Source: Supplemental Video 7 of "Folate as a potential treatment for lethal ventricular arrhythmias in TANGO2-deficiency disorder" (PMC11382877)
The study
The authors make cardiomyocytes from induced pluripotent stem cells (iPSC-CMs) of two patients with TANGO2-deficiency disorder, a genetic disease with episodic ventricular arrhythmias, and compare them with matched isogenic controls in electrical recordings and drug or vitamin treatments.

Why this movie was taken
It is part of the basic characterisation of the cell lines. It shows TAN002corr (TAN002c in the text) iPSC-CMs after replating. This is the isogenic line in which the patient's homozygous TANGO2 G154R variant was corrected by CRISPR/Cas9 editing. No treatment is stated for this movie. The view is a single greyscale transmitted-light panel (it looks like phase contrast) with black bars left and right; no fluorescent marker, label, clock or scale bar is visible in the first and last frames. Frame interval, playback speed, scale and days since replating are not stated. The file has 947 frames, only about 400 distinct, so many are repeats.

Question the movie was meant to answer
What, if anything, do the replated cells do over time, where in the field, and with what timing?

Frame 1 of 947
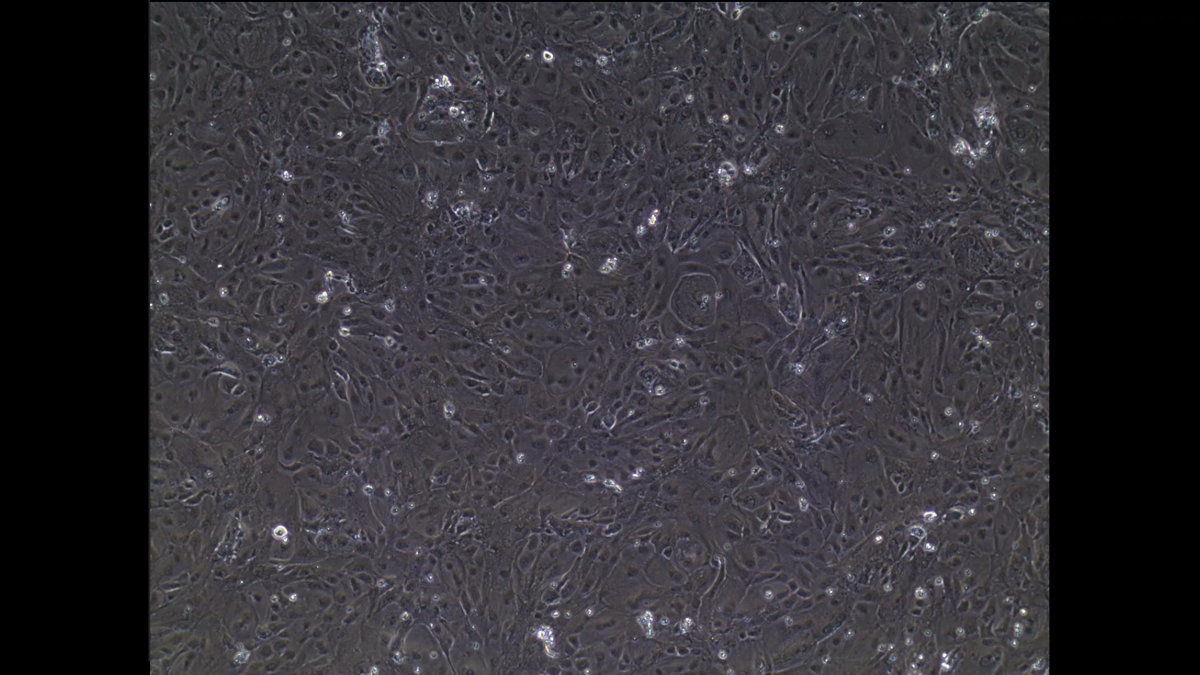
These corrected TANGO2 iPSC-cardiomyocytes have re-formed an attached, nearly confluent sheet after replating: flat, polygonal to elongated cells meet edge to edge across almost the whole field, many with a distinct nucleus. Phase-bright, rounded bodies dotted over the sheet are probably dead or poorly attached cells and clumps left from replating. Without a marker, I cannot tell cardiomyocytes from any stromal cells among them.

In other work, iPSC-cardiomyocytes are electrically immature and fire spontaneously. Each action potential opens L-type calcium channels, the entering calcium releases more from the sarcoplasmic reticulum, and calcium binding to troponin lets myosin shorten the sarcomeres. Gap junctions pass the depolarisation on, so a well-coupled sheet contracts almost as one, while poorly coupled patches beat separately. Calcium pumps and exchangers then clear the calcium, and the cells relax.

In this line the G154R variant has been repaired, so the movie tests whether the control cells work as heart muscle: whether they beat, how regularly, and how far each beat spreads. Some neighbours fan toward shared points or wrap around large spread cells, suggesting tension across the sheet. A single frame cannot show whether the cells are contracting or at rest, so this is the reference shape for judging later displacement.

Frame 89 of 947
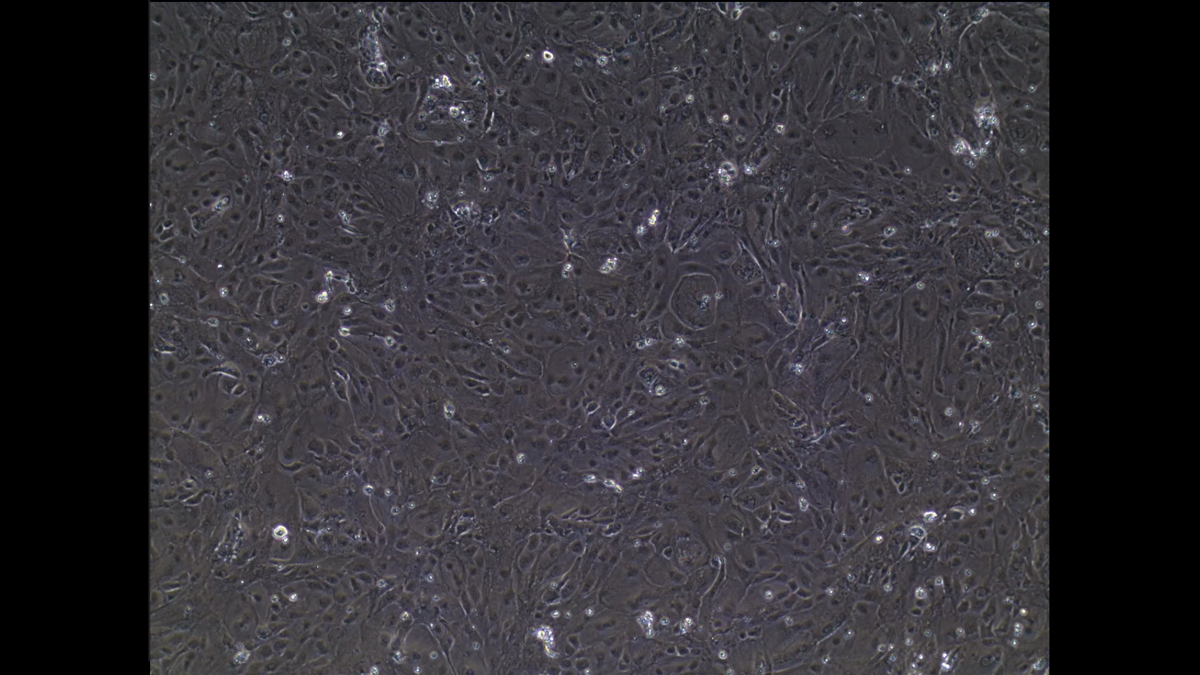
The corrected cardiomyocytes stay at rest through this whole interval. Their borders, the fanned neighbours, the large spread cells and most rounded bodies keep their positions, and no shortening and recovery interrupts the stretch at any moment. The sheet also stays attached, with no visible migration, rounding up or detachment.

A long quiet period does not mean that the cells cannot fire. In other work, single iPSC-cardiomyocytes often spend far longer relaxed than contracting, with one to four seconds of rest between beats in slow cells (PMC3984432). The most likely reading is diastole: calcium has been pumped back into the sarcoplasmic reticulum or out of the cell, few crossbridges pull, and spontaneous depolarisation has not yet reached threshold. No rate can be given before a beat is seen.

One rounded body does move, by more than half its own width, while the cells beneath it stay put. It is probably a loosely held dead cell or debris creeping over the sheet.

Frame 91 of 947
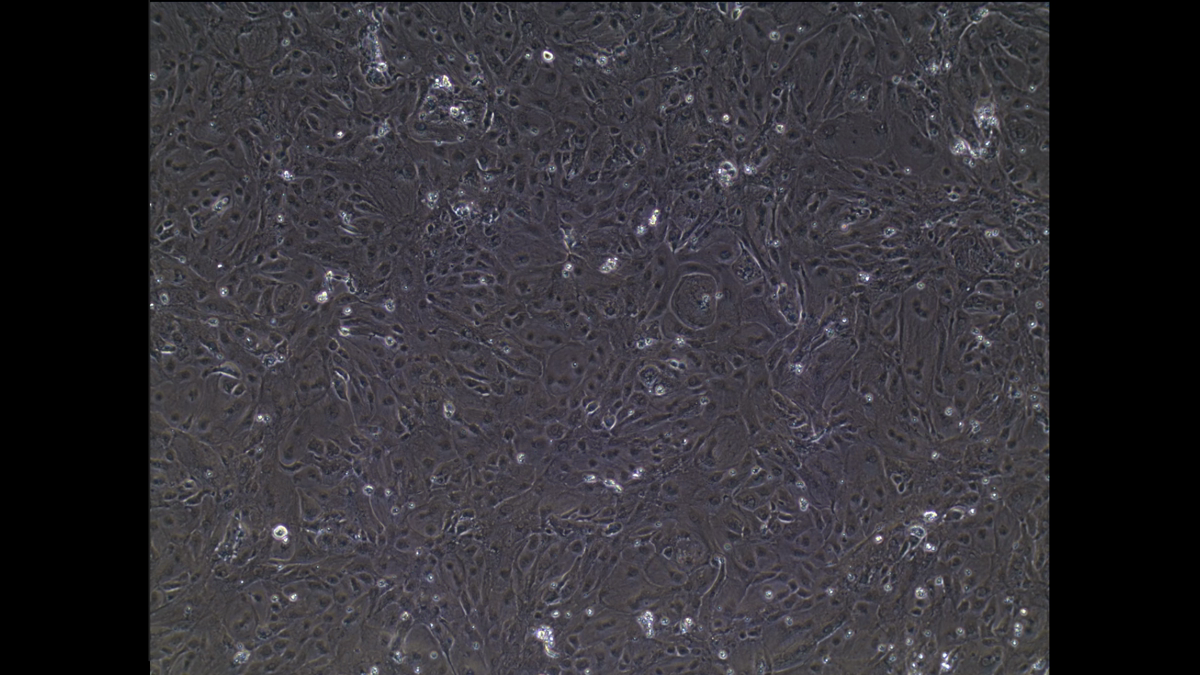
The corrected cardiomyocytes start a beat here. Within two frames, after the long rest, cells in many separate parts of the sheet shift and sharpen together. They probably do so because an action potential has opened L-type calcium channels, the sarcoplasmic reticulum has released more calcium, and myosin has begun to pull.

The displacement is small, typically one or two hundredths of a cell width, because flat cells fixed to a stiff dish and to each other contract almost isometrically. Neighbouring groups move in different directions, as local shortening would produce and as a stage or focus shift would not. The edges probably sharpen because cells thicken slightly as they pull.

The change appears across the full width of the field at once, so the cells are well enough coupled to fire almost together. One side leads the other, but the patient-line recording shows the same lead on the same side, so the camera or compression may cause it and it does not mark a pacemaker.

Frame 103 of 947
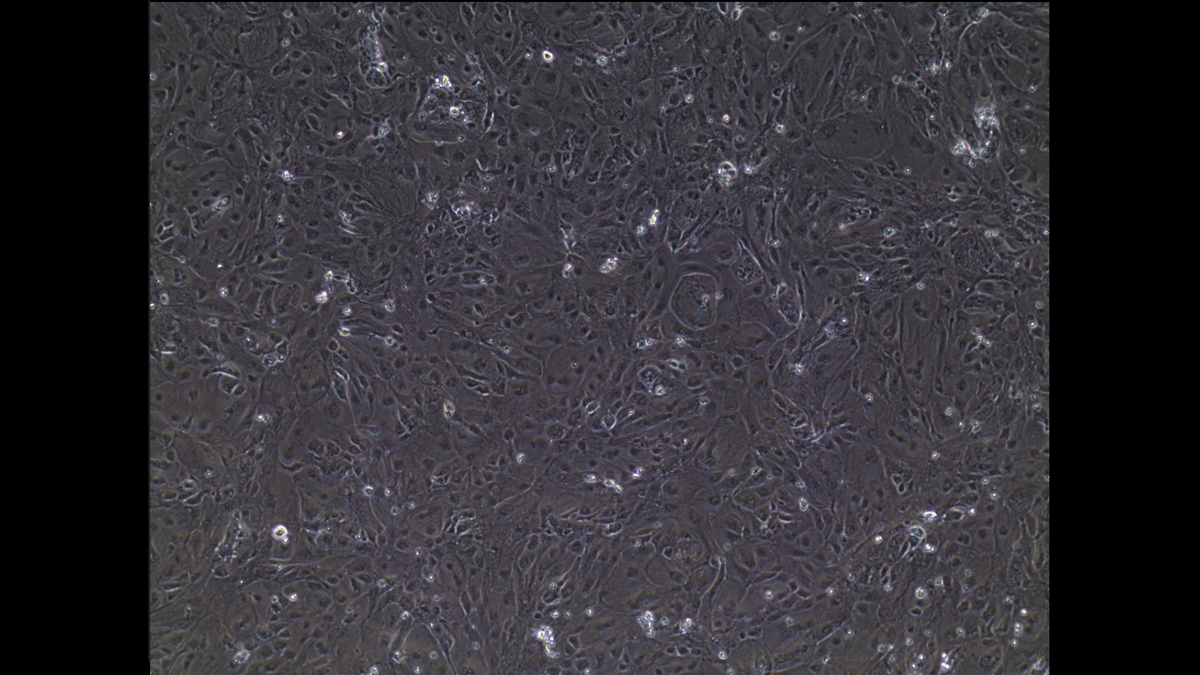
The corrected cardiomyocytes are still contracting, and the beat that began in the previous note is now almost at full strength. The side of the sheet that lagged has joined by frame 99, and by the end the cells have reached about nine tenths of their peak displacement. Calcium is probably still high enough to keep crossbridges cycling, and relaxation has not begun.

Most cells move by only a few hundredths of a cell width at most, which is why their spacing looks unchanged by eye. Two groups pull harder. Cells to one side of the fan draw up toward the cells above them, and elongated cells beside a cluster of bright rounded bodies near the sheet's edge close in on one another. Some rounded bodies ride along with the cells that carry them, so they are tugged passively.

The large ringed cell and the hooked border of the broad flat cell below the fan barely move. They may be weakly contractile or simply anchored where opposing pulls cancel.

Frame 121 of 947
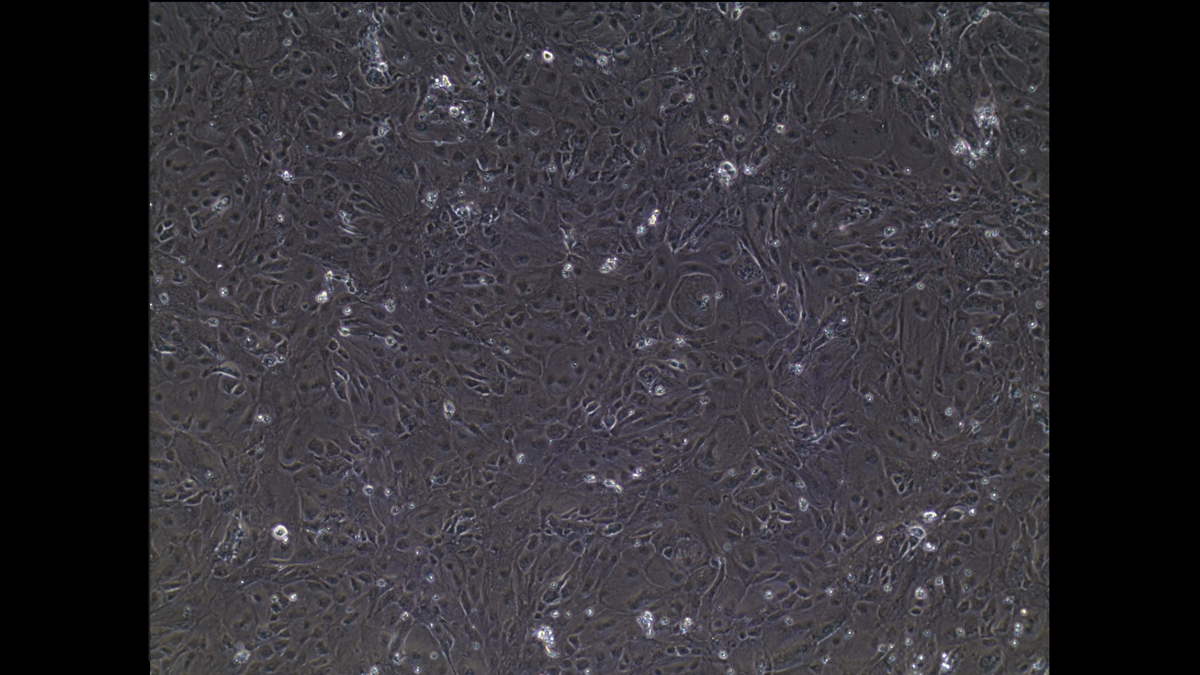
The corrected cardiomyocytes reach peak contraction near frame 109 and have begun to relax by the end. About 18 frames after the beat started, displacement and edge sharpness are greatest across the sheet. From about frame 113 they fall, and by frame 121 roughly six tenths of the peak remains.

This is the turn from systole to relaxation: release of calcium ends, pumps and the sodium-calcium exchanger lower it, and myosin detaches so that attachments and stretched neighbours can draw the cells back. Movement away from rest followed by return along the same path is what a twitch produces, and this confirms the beat.

Not every group relaxes in step. The elongated cells beside the cluster of rounded bodies have already started to spring back, while cells beside the fan are still pulled in. Such differences could come from how long calcium stays high in each cell or from the load that neighbours place on it.

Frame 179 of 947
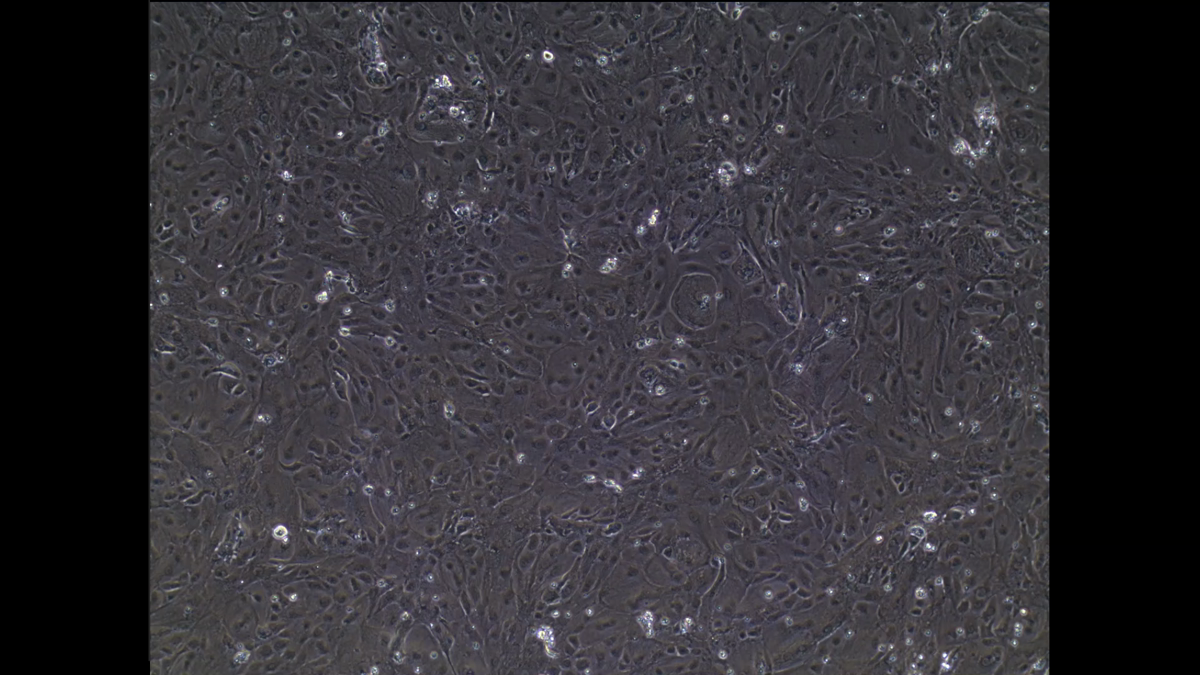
The corrected cardiomyocytes relax through most of this interval and are back at rest by its end. The sheet has lost half of its peak displacement by about frame 127, four fifths by frame 163, and is within about a twentieth of its resting shape at frame 179. Contraction took about 18 frames to reach its peak and relaxation takes about 70, so the return is much the slower phase.

That asymmetry is usual in heart muscle, because calcium release is abrupt while its removal by SERCA and the sodium-calcium exchanger is gradual. In immature iPSC-cardiomyocytes, removal is probably slower still.

The elongated cells beside the cluster of rounded bodies overshoot slightly: they are carried past their resting position in the opposite direction before settling. They probably relax first and are then stretched by neighbours still pulling. The softening of borders on the last frame is mostly a compression refresh. The sheet returns to the same shape, so the beat leaves no lasting strain.

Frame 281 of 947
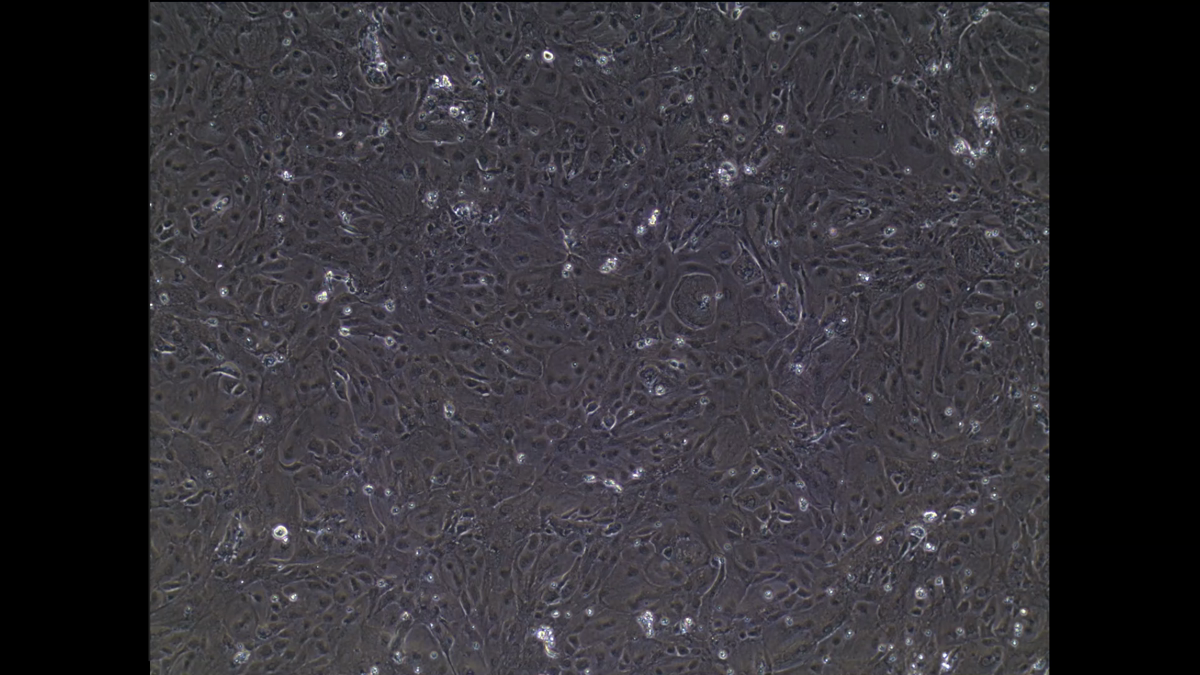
The corrected cardiomyocytes are at rest between beats. For about 100 frames after the first twitch ended, the fan cells, the broad flat cell below them, the ringed cell and their neighbours hold the same positions, with no small or local beat in between. One complete cycle is therefore a fairly brief contraction, a slower relaxation and then a long diastole.

During this pause, calcium is probably low and the membrane is drifting toward threshold by spontaneous depolarisation, which immature iPSC-cardiomyocytes can do without a separate pacemaker tissue. The absence of movement anywhere in the field also argues that no uncoupled patch is beating on a rhythm of its own.

The borders remain where they were before the beat, so the cells relaxed fully and their attachments to dish and neighbours did not slip. The single loosely held rounded body keeps creeping the same way over the sheet, by about half its width or more, at a steady pace unrelated to the twitch.

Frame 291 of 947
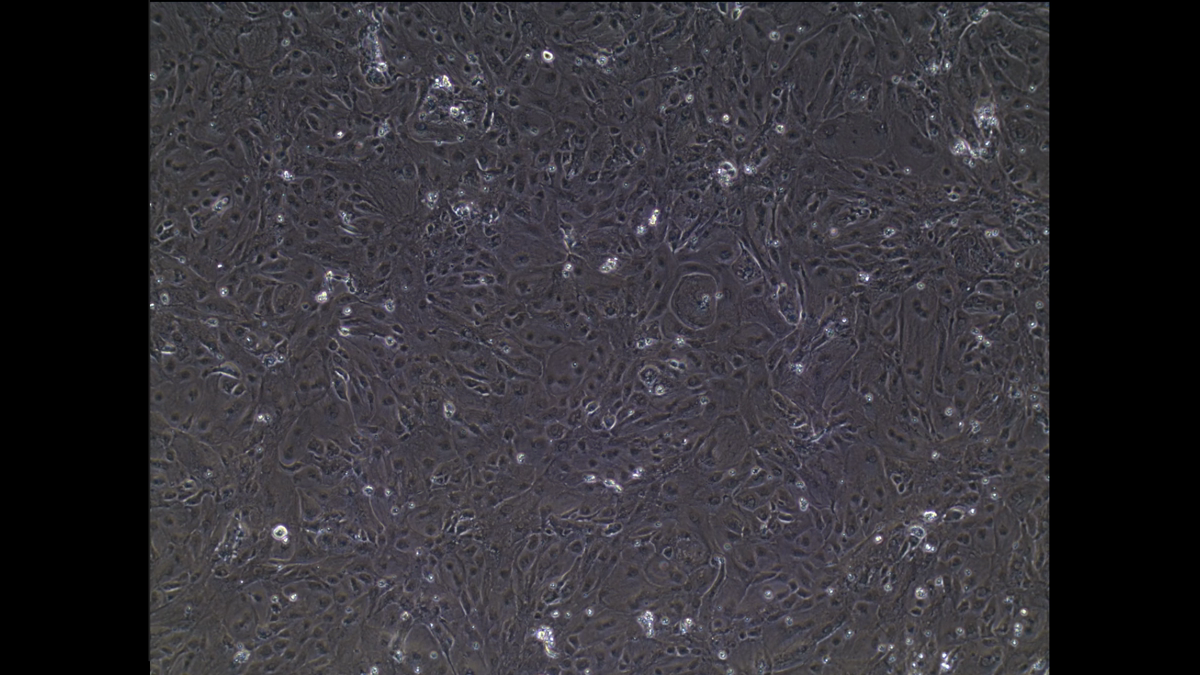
The corrected cardiomyocytes beat a second time. The sheet is still at rest at frame 281, starts to shorten at 283 and reaches about four fifths of its peak displacement by 291, about 192 frames after the first beat began. The same cells move in the same directions as before, including those drawn up beside the fan and the elongated cells closing in beside the cluster of rounded bodies.

This repeat makes the cells' own sarcomeres the natural source, because each group has a fixed anchorage and fibre direction and so pulls the same way on every beat. The large ringed cell again barely moves.

Every region joins, as expected if gap junctions carry one action potential through the sheet faster than the recording resolves. The side that appears to lead is the same as in the first beat, but the recording itself may impose that order, so no pacemaking site can be named. One interval does not yet show how regular the rhythm is.

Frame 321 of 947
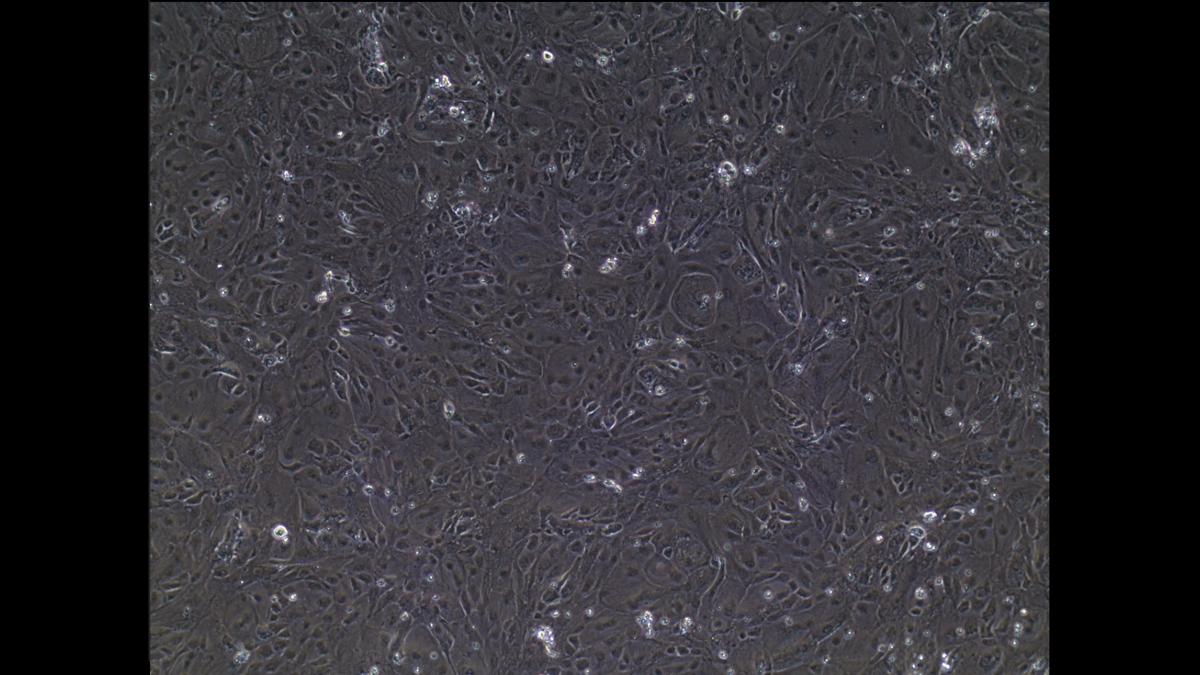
The corrected cardiomyocytes complete the second contraction and relax about halfway. Displacement peaks near frame 301, about 18 frames after this beat began, and has fallen by half near frame 320. These times match the first beat closely, so calcium release and removal probably follow the same course each time.

The movement remains small, from about one or two hundredths of a cell width in most of the sheet to about a twentieth in the strongest group, and this explains why cell spacing looks unchanged at a glance. It is nevertheless a contraction, because cells go out and return and neighbouring groups move in different directions.

The elongated cells beside the cluster of rounded bodies are again early to spring back, while those beside the fan are held in longer. The same unevenness on two beats suggests a lasting local difference in relaxation speed or load, and not chance. Some cell borders still look sharper than at rest, as expected while tension remains.

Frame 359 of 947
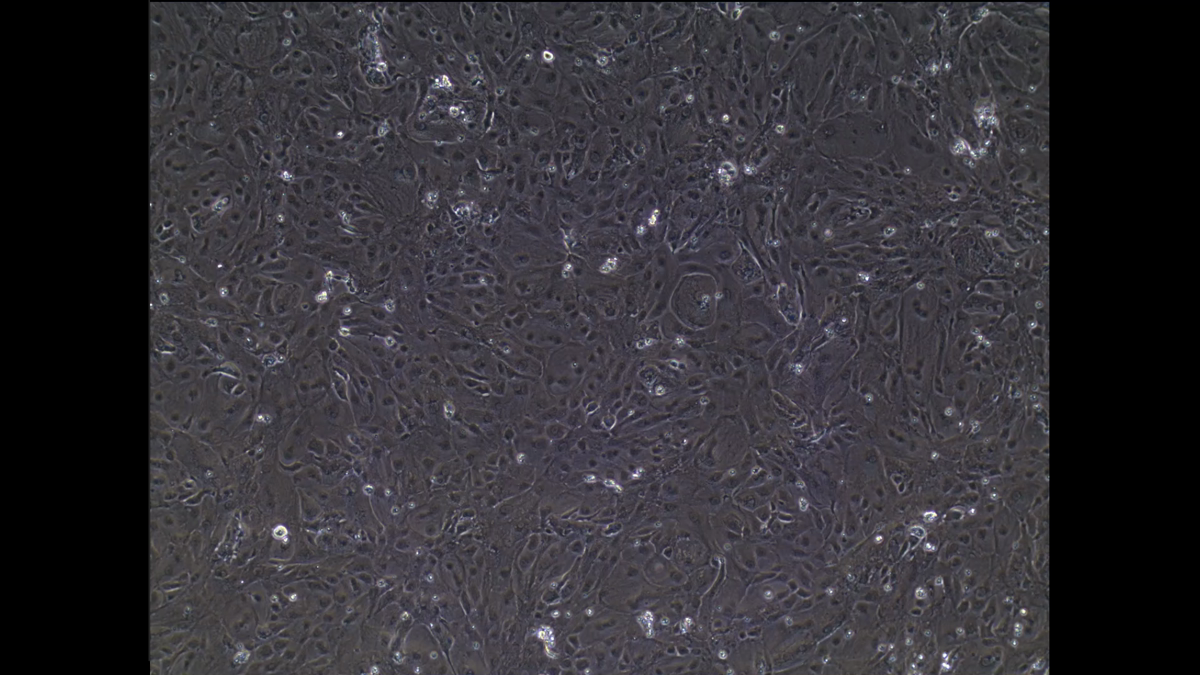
The corrected cardiomyocytes finish relaxing from the second beat. About half of the peak displacement remains at the start, a third near frame 341 and a fifth at 357, and by the end the sheet is close to its resting shape. The slow, decelerating return fits calcium being pumped away while the last crossbridges detach and stretched attachments recoil.

The softening of many borders is therefore partly real: cells that thickened as they pulled become flatter and lose edge contrast. The final step at frame 359 is abrupt and affects rounded bodies too, so that part is a compression refresh and not sudden relaxation.

The relaxation takes about the same time as in the first beat. The cells again return to where they started, with no loss of attachment or net creep, so the sheet is ready for another cycle from the same resting length.

